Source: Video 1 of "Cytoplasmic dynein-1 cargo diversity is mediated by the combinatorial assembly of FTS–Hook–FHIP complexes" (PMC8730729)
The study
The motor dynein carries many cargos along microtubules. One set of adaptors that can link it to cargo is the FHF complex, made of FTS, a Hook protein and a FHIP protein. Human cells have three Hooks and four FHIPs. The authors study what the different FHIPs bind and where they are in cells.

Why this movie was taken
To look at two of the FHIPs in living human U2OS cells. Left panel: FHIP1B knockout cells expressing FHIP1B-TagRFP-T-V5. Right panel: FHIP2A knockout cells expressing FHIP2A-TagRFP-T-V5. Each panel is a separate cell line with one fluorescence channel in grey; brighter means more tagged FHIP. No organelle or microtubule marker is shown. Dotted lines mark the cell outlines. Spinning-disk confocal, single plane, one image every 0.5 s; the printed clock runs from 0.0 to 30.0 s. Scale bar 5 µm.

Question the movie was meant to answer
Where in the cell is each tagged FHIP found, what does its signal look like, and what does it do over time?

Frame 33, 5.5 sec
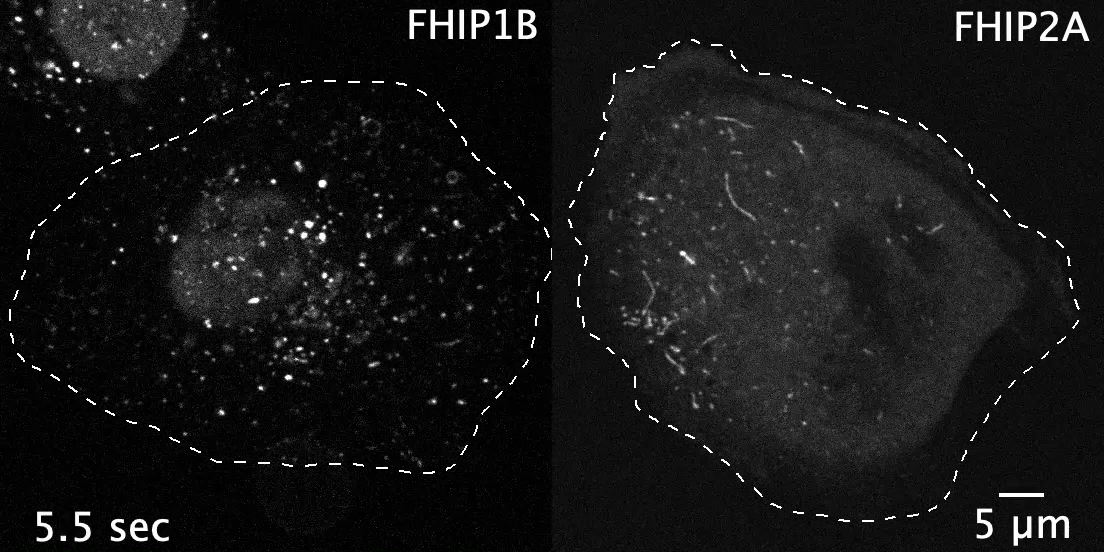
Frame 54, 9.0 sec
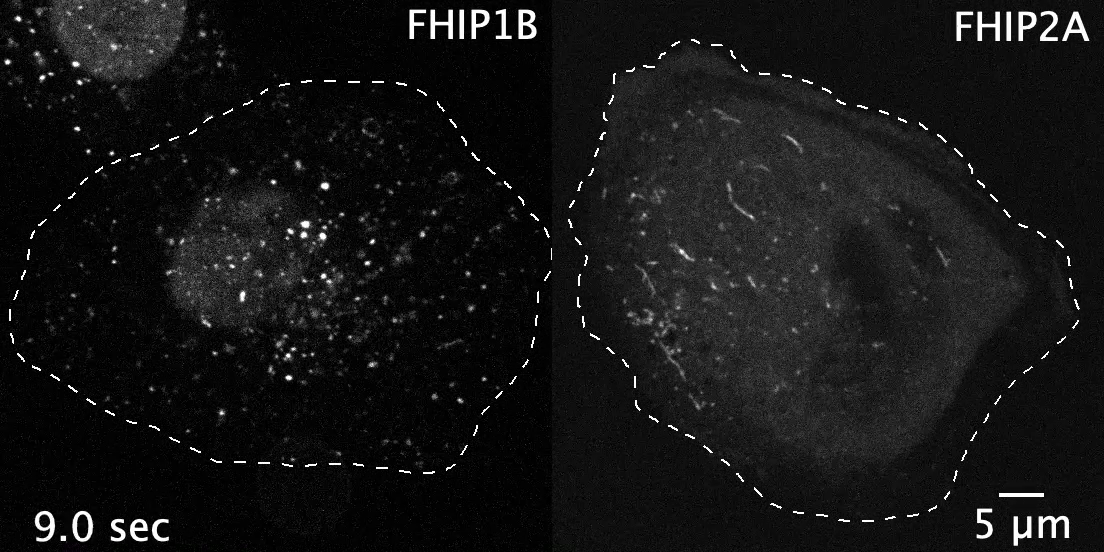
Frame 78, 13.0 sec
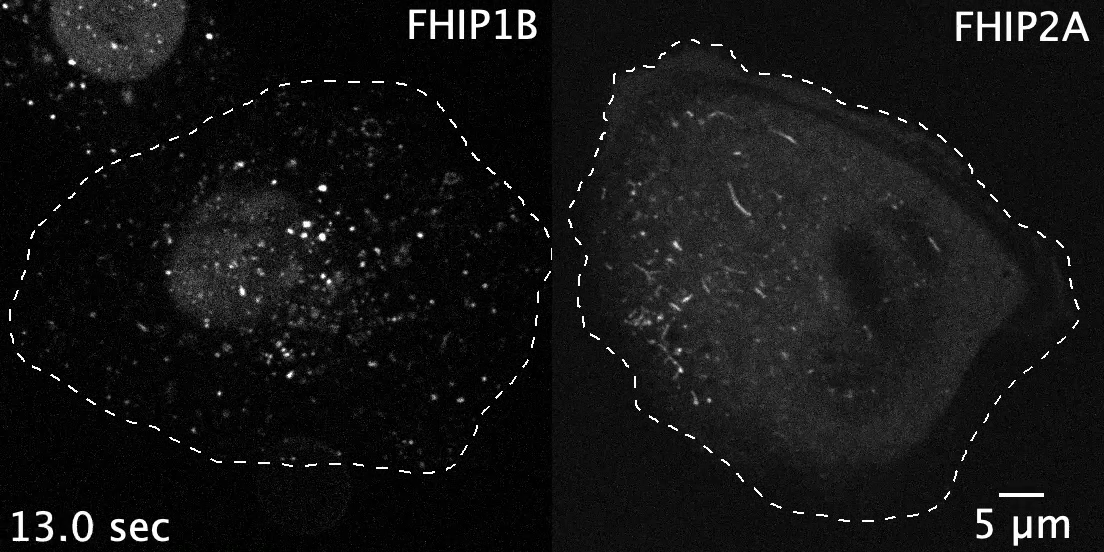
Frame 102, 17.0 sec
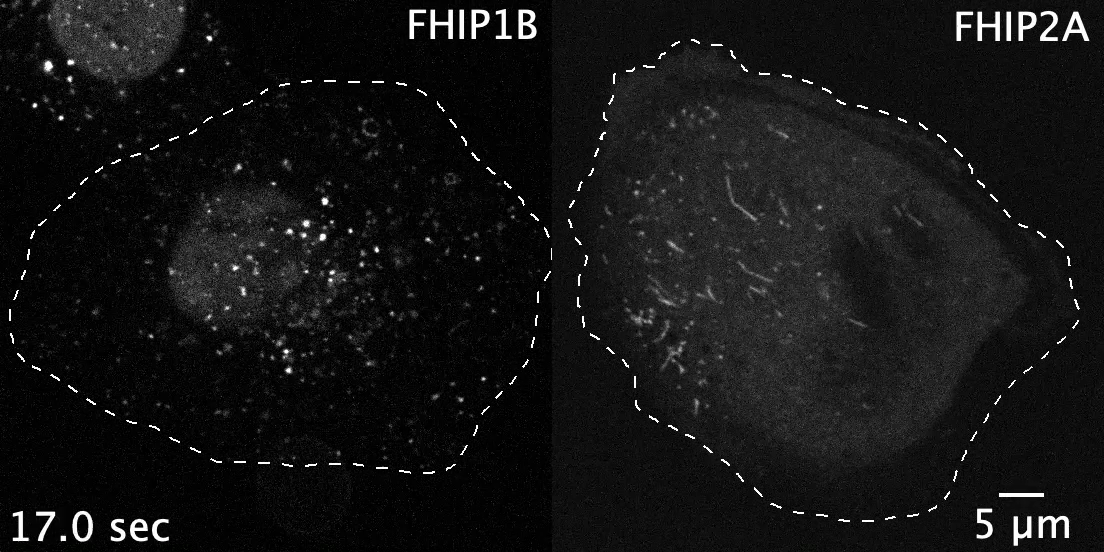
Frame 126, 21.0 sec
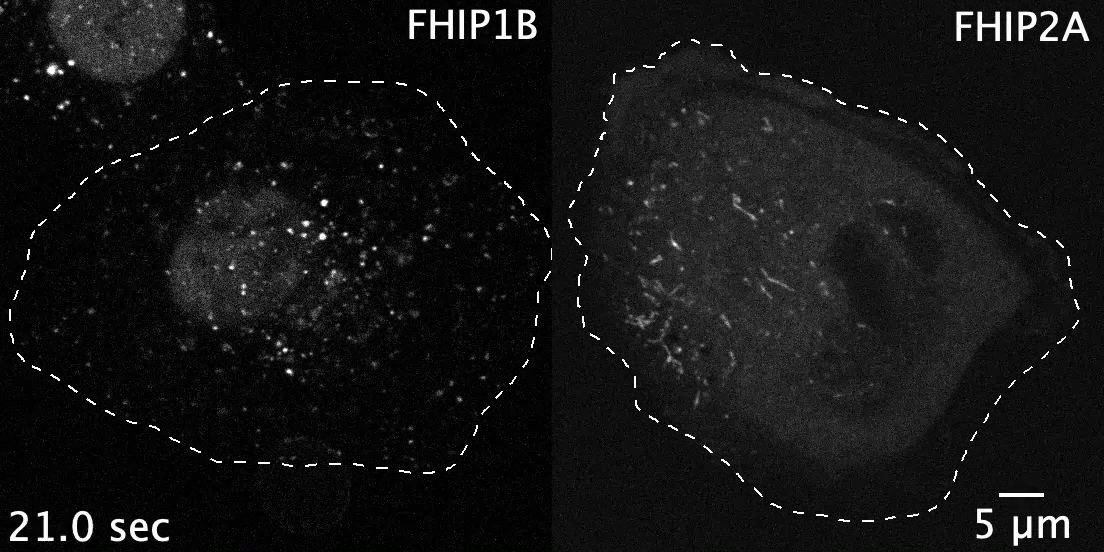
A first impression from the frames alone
Burst of several FHIP2A strands beside the cluster within about a second. Frames: at 11 s this region holds dots and one or two short rods. At 12-12.5 s about five or six strands of different orientation are visible there, and the tubule that later slides about 11 µm inward first appears in this group. The nearby interior tubule stays in focus across the same interval, so a shift of the whole focal plane is a poor explanation. Inference: the cluster may release or extend tubules in episodes, for example after a local rise in active Rab or motor engagement, rather than at a steady rate. A local membrane sheet tilting into the plane is the alternative.

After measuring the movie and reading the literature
Dots and short rods lengthen into several strands
In one small area of one cell, one or two visible membrane strands became four to six over about 2-4 seconds; 8 of the 10 newly scored strands lay mostly on or beside material already in view, so this reads as ordinary reshaping or movement of existing membrane, not a timed release.

FHIP2A marks dots and thin tubules that the source paper links to Rab1A and ER-to-Golgi traffic. The first reader saw several strands appear beside the peripheral cluster at 11-12.5 s and suggested episodic release.

Limits first. This is one event in one cell, one plane and one channel. Height, Rab activity and motor engagement cannot be tested. The tagged protein is far above its natural level.

The change is there. The site holds mostly one or two clear strands at 10.5-13 s and mostly four to six at 13.5-18 s; summed length roughly doubles. Strands persist and move across distinct images. But the rise takes 2-4 s, at least two of the strands existed already, and the site was as strand-rich at time zero.

Where do the strands come from? Of 10 strand onsets scored here, 8 lay mostly on or within 4 px of signal detected 1-2 s earlier; the same shapes shifted a few micrometres would do so 18 % of the time. Elsewhere in the cell it is 41 of 55 against 16 %. Light around the strand rose at only 1 of 10 onsets and fell at 3. So dots and rods that lengthen, turn or slide are the usual source, here as in the rest of the cell. Nearby earlier signal does not prove identity, and three strands had almost no signal at 10-11 s.

A diffuse patch does brighten at the site at 10-11.5 s. I first took it as strands coming into focus, but only 2 of 10 onsets show haze rising before and falling after, close to chance (32 of 300), and a wider filter gives only 2 SD. Local tilt stays possible. A whole-field focus shift does not, as the interior tubule and the rest of the cell stay sharp.

Is it a burst? Seven onsets in 2.5 s give p = 0.011, chosen after the fact; four in 1.5 s give p = 0.33. A scan found nothing but missed injected bursts, so it decides nothing. Rises nearly as large occur elsewhere in the cell, and groups of 4-5 onsets in 3 images occur in 3 of 3 cells of Videos 7 and 11.

The source shows the result but not the onset: the Figure 4D inset is this site at about 16 s. Rab1 elements elongating and sending out tubules are already described. What remains is a single grouped occurrence, not shown to exceed chance.

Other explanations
1. Local sheet or tubules tilting into the plane. About 20 %. For: diffuse patch at 10-11.5 s. Against: haze criterion met at 2 of 10 onsets; only about 2 SD with a wider filter. Needs volumes; not testable here.
2. Episodic release from the cluster by active Rab or motor engagement. About 10 %. For: 7 onsets in 2.5 s (p = 0.011, post hoc); joint largest strand rise of any tile, 2.25. Against: rises of 1.75-2.0 elsewhere; p = 0.33 at 1.5 s; no general light gain; no Rab or motor channel.
3. Whole-field focus shift, or detection/display artefact. About 5 %. Against: interior tubule (13-16) and rest of cell (7-8) keep their focus measure; no jump between images; strands persist and move.
Chance grouping of independent onsets is not a separate rival: it is part of the best explanation, and neither shown nor excluded because the scan lacked power.

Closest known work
Nearest: PMC6182704 (review, opened): GFP-Rab1 elements at ER exit sites become elongated, and dynamic tubules protrude from vacuoles and pinch off; Rab1 recruitment oscillates (citing Sannerud 2006 and Marie 2009, not opened). Same: dots or compact elements giving tubules, also peripherally. Differs: Rab1 in NRK cells, not FHIP2A, no grouped onset. Left as new: only that several onsets fell within seconds in one place, once, which is not shown to exceed chance.
PMC8730729 (source, opened): same cell and site as a still.
PMC4976911 (opened): Rab1b puncta and tubules, mobile or long-lived; no grouped onset.
PMC4021352 (opened): short motile ER-to-Golgi VSV-G tubules, 1-2 per 50 s in controls, 3-10 after dynein depletion; no grouped onset.
PMC7390636, PMC8750537: found in search, not opened.

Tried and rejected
Haze turning into strands: my first lead, withdrawn as a general account because only 2 of 10 site onsets (5 of 55 elsewhere, 32 of 300 random points) met the criterion. Whole-field drift or focus jump: none. Cell-wide scan for clustered onsets: not significant but missed injected bursts, so not used as a negative. The later 11 µm slide was not tracked, so I make no claim that its tubule began here.

